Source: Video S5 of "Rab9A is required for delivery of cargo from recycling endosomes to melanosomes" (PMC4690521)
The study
The authors use immortal mouse melanocytes, either depleted of single trafficking proteins by retroviral shRNA or derived from mutant mice, and ask by fixed and live microscopy how cargo travels from recycling endosomes to melanosomes, the pigment-making organelles.

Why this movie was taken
It is one of a set filming the same marker in control, knockdown and mutant melanocytes. Here wild-type (melan-Ink4a) cells were transduced with an shRNA against the small GTPase Rab38 (Rab38 sh-1) and transiently transfected with GFP-STX13 (green), a SNARE protein of recycling endosomes. Single panel, GFP channel only, widefield fluorescence at 37°C, about 48 h after transfection. The label gives the cell line, shRNA and marker; the white box marks a region of interest. The file has 21 frames; the methods say streams were captured over 3-5 min, but the frame interval is not given and no clock or scale bar is visible.

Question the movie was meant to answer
What do the GFP-STX13-labelled structures look like in a cell depleted of Rab38, and how do their shape and position change over time?

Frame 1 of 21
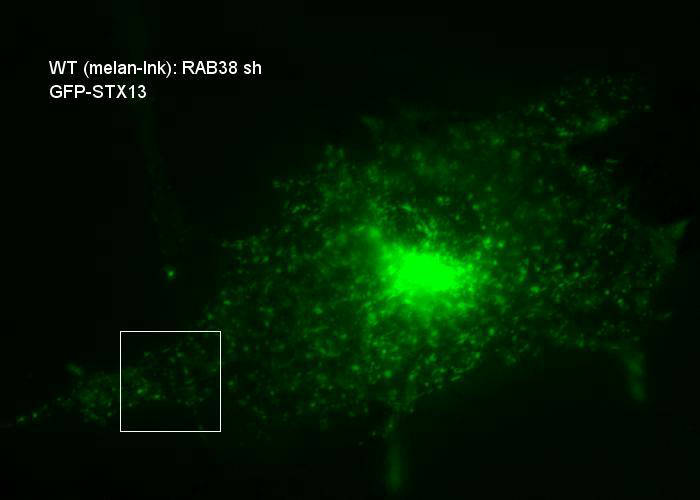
This melanocyte builds melanosomes by importing cargo such as tyrosinase-family enzymes. From other work, recycling endosomes extend tubules, shaped by BLOC-1 and pulled along microtubules by motors, that deliver this cargo to maturing melanosomes (PMC6280653). STX13 is a SNARE of these recycling endosomes, so GFP-STX13 marks both the sorting compartment and its carriers. Rab38, with its relative Rab32, acts on the melanosomal route, activated by BLOC-3 (PMC3502862) and working through effectors such as VARP. The movie probes whether endosomes still make, extend and move their tubules when Rab38 is depleted; Rab32 may partly compensate, since the two have largely overlapping roles in melanocytes (PMC10551901).

At the start, the cell holds a dense STX13 pool near its centre, probably the pericentriolar recycling compartment and Golgi region, where microtubules usually converge; saturation hides its internal form. Around it, hundreds of separate structures spread through the cytoplasm and into the thin process crossed by the white box. Most are puncta, with some short rods and a few longer, curved profiles just beside the central pool. Long tubules are not obvious in the periphery, but a wild-type cell filmed with the same marker also shows mainly puncta and short rods there, so their absence is not evidence of impaired tubule extension. Melanosomes and lysosomes are unlabelled, so the identity of each punctum remains open, and one frame cannot show motion.

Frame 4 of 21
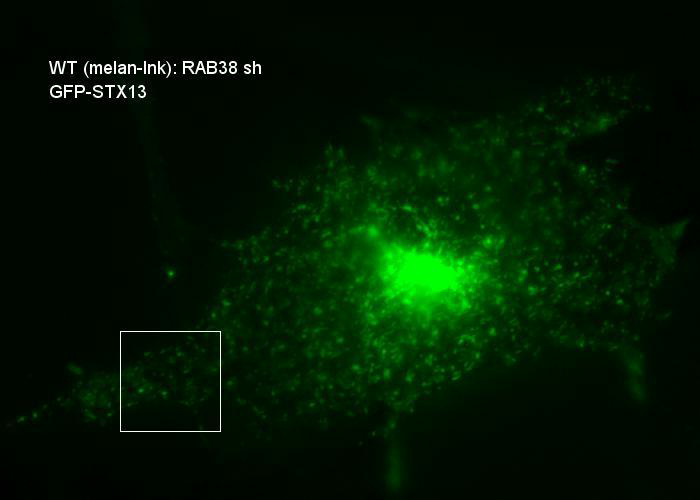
Most STX13 carriers of the Rab38-depleted cell stay near their places while a minority move or change, and the larger endosomal layout holds still. From each frame to the next about four in five puncta keep their position, and about six in ten still hold it from the first frame to this one. Positions are therefore kept far more often than random reshuffling would allow, which suggests that many carriers are tethered, paused or docked; stretches of dim cytoplasm where puncta come and go show the mobile or focus-crossing fraction. In the boxed process one bright punctum steps toward the cell body by about its own width, while its brighter neighbour does not move.

If the 21 frames span the whole 3-5 min stream, they are roughly 9-15 s apart. In other cells, motors move endosomes at around a micrometre per second, so a carrier on a continuous run would be lost from view between frames. Most of these carriers cannot be running like that, unless the frames are much closer together. The inward step in the process fits a brief motor run, though confined drift is possible. The central pool is too saturated to show gain or loss, so net inward or outward flow cannot be judged. No long tubule visibly extends into the periphery, though a brief one could be missed between frames.

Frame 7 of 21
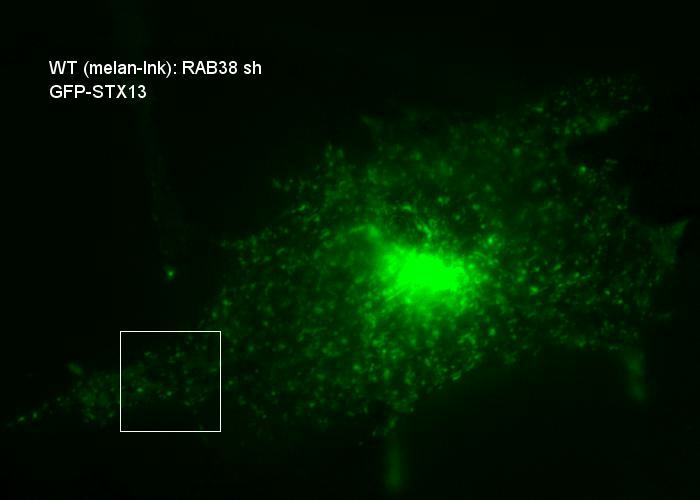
The Rab38-depleted cell moves an elongated STX13 membrane toward its centre. Above the central pool, a short rod present at the start of the interval gives way to a thin, straight strand several punctum-widths long, running toward the pool; in the next frame only its near-pool part remains, and by this frame only a fainter trace is left beside the outer arc. The shift is inward at each step, so this is probably a tubular carrier that stretched and ran along a microtubule toward the pool, although a tilted tubule crossing focus could look similar. Rab38 loss therefore does not abolish elongated STX13 structures here.

Around this, the cell stays near steady state. The central pool, the hooked profile at its edge and the curved group of short rods on its far side persist, and about six in ten puncta keep their positions. Beside the pool, a bright compartment also stays, while its smaller companion disappears between the last two frames; it may have moved off, merged or left focus. Fine streaks point toward the pool along its flank, probably lying along converging microtubules. In the boxed process, the bright punctum advances a little further toward the cell body past neighbours that mostly hold still, and no long tubule is clear.

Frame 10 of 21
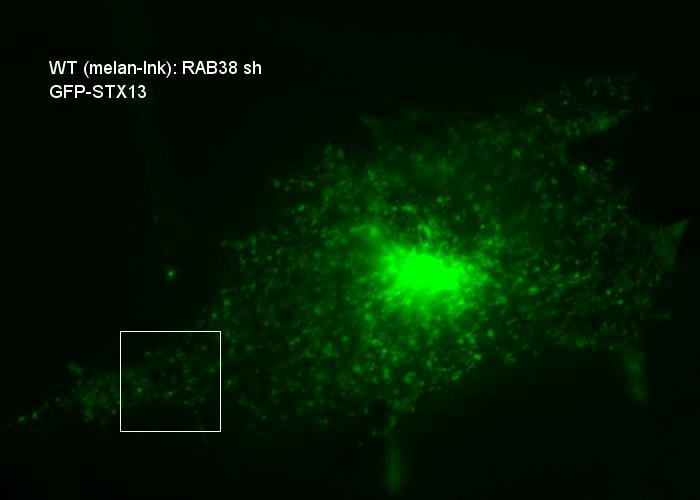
The Rab38-depleted cell is remodelling some of the larger STX13 membranes as well as its small carriers. The bright compartment beside the central pool, which I took for an anchored sorting endosome, is distinct through the first two frames, then dims abruptly within one frame step and leaves fainter puncta around its old position, so its bright state was temporary. It may have broken up into carriers, moved off or left focus; no fission is resolved. Above the pool, the curved pair of profiles draws into a compact arch or loop and its upper inner limb then draws away from the line toward the outer arc, as a flexible endosomal membrane might when it bends or retracts, though overlapping tubules could look the same.

At the cell's lower edge, a bright punctum emerges at one end of the curved group of rods over the last two frames, either a carrier arriving or part of the group contracting or coming into focus; the rods beside it remain. The hook stays put, and fine streaks still fan out from the pool, probably along microtubules. Elongated membranes therefore survive near the pool. In the boxed process most puncta hold their places, including the bright one that had been moving inward, which has now nearly stopped; no long tubule is clear.

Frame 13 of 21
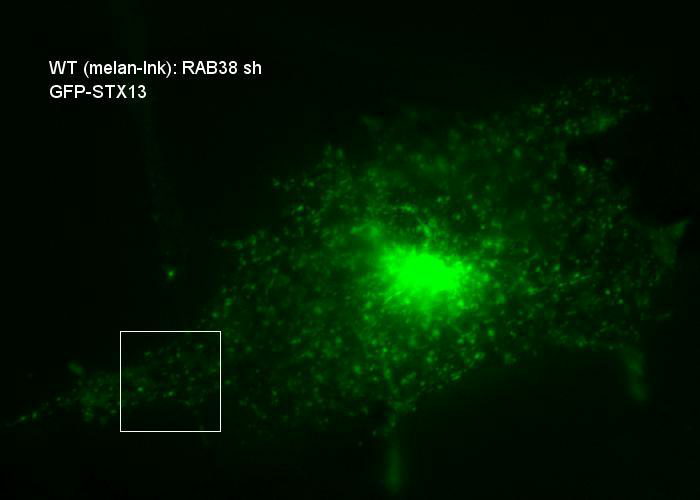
The Rab38-depleted cell still holds thin, elongated STX13 membranes, and this interval shows two of them well. Above the central pool, a fine strand stands out between the outer arc and the brighter stub nearer the pool. It lies where one edge of the earlier, broader curved profile already ran, so it was probably uncovered when the neighbouring limb drew away rather than newly extended. That keeps retraction or bending of the neighbouring membrane as a good reading of the compact loop, although end-to-end alignment of separate profiles could mimic a continuous strand.

Toward the base of the lower process, a profile lengthens over the last two frames: an elongated punctum continues into a faint, nearly straight line toward the process, clearest in the current frame. It may be a tubule growing along a microtubule, or a row of carriers or a tilted tubule coming into focus. The bright punctum at the lower edge, which appeared in the previous interval, stays in place. The boxed process holds puncta and short rods, most of them in the same positions. Rab38 depletion therefore does not abolish elongation in this cell, though reduced frequency, length or melanosome contact remains possible.

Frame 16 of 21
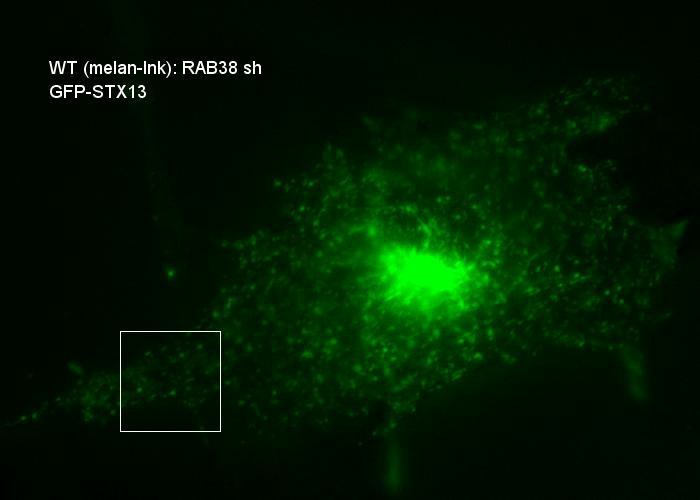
The Rab38-depleted cell keeps at least one elongated STX13 membrane in place while some small carriers turn over. The fine strand above the central pool stays visible throughout the interval, still running between the outer arc and the stub, and now reads as a smoother curve. Its persistence favours a single, relatively long-lived tubule, probably held along a microtubule or anchored at its ends, over a chance alignment of separate profiles, though widefield blur cannot prove continuity.

The straight profile at the base of the lower process behaves differently: its outer part is lost over the interval, leaving mainly puncta and a short stub. It may have retracted, broken up, moved off or left focus, and the whole cell softens slightly over these frames, so focus is a real possibility; no fission is resolved. The streaks fanning from the pool are still visible but less distinct than before. Near the lower edge, the rods linking the curved group are no longer clear, while the bright punctum at one end and the oblique profile at the other persist. In the boxed process about half the puncta keep their positions across the interval, with no clear long tubule. Elongated membranes thus vary in lifetime here, but whether Rab38 loss alters that needs the controls.

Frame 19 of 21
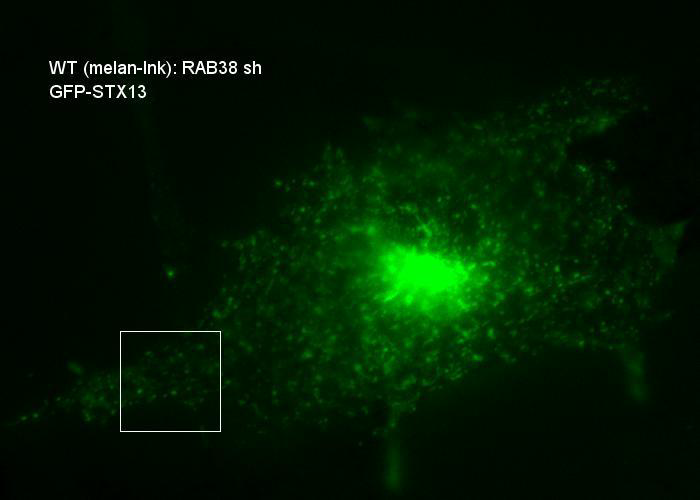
The Rab38-depleted cell remains in the same steady state, with a minority of small STX13 carriers turning over around longer-lived membranes near the central pool. The strand above the pool is still there in every frame, changing between a more bent and a straighter course while keeping its position. That strengthens the reading of one flexible tubule, probably held at points along a microtubule, although small focus shifts could exaggerate the bending.

The cell also gains distinct elongated profiles around the pool. On the lower flank, one streak sharpens into a short bright rod pointing at the pool, and a compact body brightens next to it. Off another side, a short rod becomes smooth and continuous where a row of puncta lay at the start of the interval. Puncta may have joined or aligned there, or a tubule that was always present may have come into better focus; fusion is not resolved. In the boxed process most puncta hold position, including the bright pair, without a clear long tubule. The elongated membranes we can follow are mostly close to the pool, a distribution that only control cells could link to Rab38 loss.

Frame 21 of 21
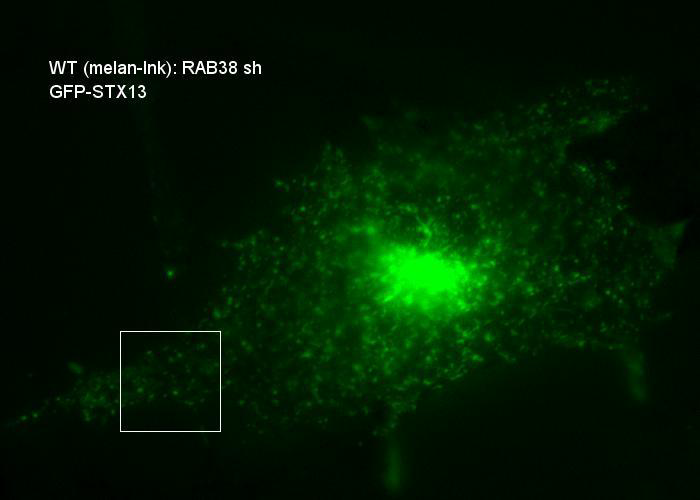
The Rab38-depleted cell ends the movie with the same endosomal organisation: a persistent central pool and small STX13 carriers, most of which hold their places while others turn over. The flexible strand above the pool survives to the last frame, its pool-side end now looking forked. The second arm lies where a separate rounded profile already sat in earlier frames, so two membranes touching or crossing is at least as likely as a tubule that branches. The short rod off the pool's side shortens and then looks like two joined puncta in the last frame; it may be breaking up, bending or tilting, and no separation is resolved. The streak on the lower flank stays distinct to the end, as does the compact body beside it.

Puncta in the boxed process barely change, and no clear long tubule appears there. Over the whole movie, this cell keeps some mobile carriers and some elongated membranes, mostly near the pool. Both therefore survive knockdown in this cell, allowing for residual Rab38 or Rab32 compensation. A wild-type cell filmed with the same marker shows a similar mix of puncta and short rods, but one cell of each cannot compare tubule frequency or length, and delivery to melanosomes is not reported without a melanosome marker.

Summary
Recycling endosomes in melanocytes send tubular carriers along microtubules to melanosomes; in other work, Rab38 and Rab32 support this route with largely overlapping roles (PMC10551901). GFP-STX13 marks the endosomes and their carriers, but not melanosomes. No clock is given; if the 21 frames span the 3-5 min stream, they are about 9-15 s apart.

This Rab38-depleted cell stays near steady state. A dense central STX13 pool, probably the pericentriolar recycling compartment, keeps its place; its saturation hides any gain or loss. Most small carriers hold position: about 80% from one frame to the next, 60% over three frames and a quarter over the whole movie. They are therefore mostly tethered, paused or slowly confined, with a mobile minority. Two carriers move visibly inward: a thin strand above the pool (frames 4-7) and a punctum in the boxed process (mainly frames 1-7). A bright compartment beside the pool dims at frame 9. A fine strand above the pool stands alone from about frame 10 as a neighbouring membrane draws away, and lasts to the end. A straight profile at a process base lengthens over frames 11-13 and is mostly gone by 16. Motors probably drive the directed moves; focus changes contribute to some appearances and losses.

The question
The movie answers partly. In this Rab38-depleted cell, GFP-STX13 labels a dense central pool, hundreds of scattered puncta and short rods, and a few longer curved or straight profiles, mostly near the pool. The pool and most puncta keep their positions; some near-pool membranes last many frames, while others appear, stretch or fade. The boxed process shows mainly puncta and short rods, without a clear long tubule, and most puncta there hold still between frames.

Wild-type, BLOC-3-deficient and Rab32-depleted cells filmed with the same marker show a similar mix of puncta and short rods. With roughly the same share of elongated objects, about a tenth, they reveal no gross difference in shape, but one cell per condition and unknown frame intervals and scales cannot exclude a real one. Fission and fusion are not resolved. Whether Rab38 loss changes tubule number, length or melanosome contact requires many cells, knockdown verification and a melanosome marker.

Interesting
1. The thin strand above the pool at frames 5-6 follows a rod lying farther out at frames 3-4 and ends beside the outer arc at 7, so its signal shifts inward. A tubular carrier running to the pool is the simplest reading; a tilted tubule crossing focus is the alternative. Confidence in the inward shift is moderate to high, in motor transport moderate. Faster imaging with labelled microtubules and dynein inhibition would test this.

2. In the boxed process, one bright punctum moves toward the cell body by two to three of its own widths by frame 7, then only creeps, while its bright neighbour stays fixed throughout. The fixed one could be docked on a melanosome, tethered to actin or paused; the mover may have run briefly on a microtubule. Confidence in the motion is high, in the causes low. A melanosome marker, then disruption of actin or microtubules, would separate them.

3. The bright compartment near the pool dims within one frame step, between frames 8 and 9, shortly after its smaller companion vanished, and a fainter remainder stays in place. It may have split into carriers, moved or left focus. Confidence in the dimming is high, in fission low. Rapid three-dimensional imaging with total-intensity tracking would test it; conserved signal in the daughters would favour fission.

4. The strand above the pool persists and looks forked by frame 21, its second arm lying where a rounded profile already sat. Touching or crossing membranes are at least as likely as branching. Super-resolution imaging would decide.

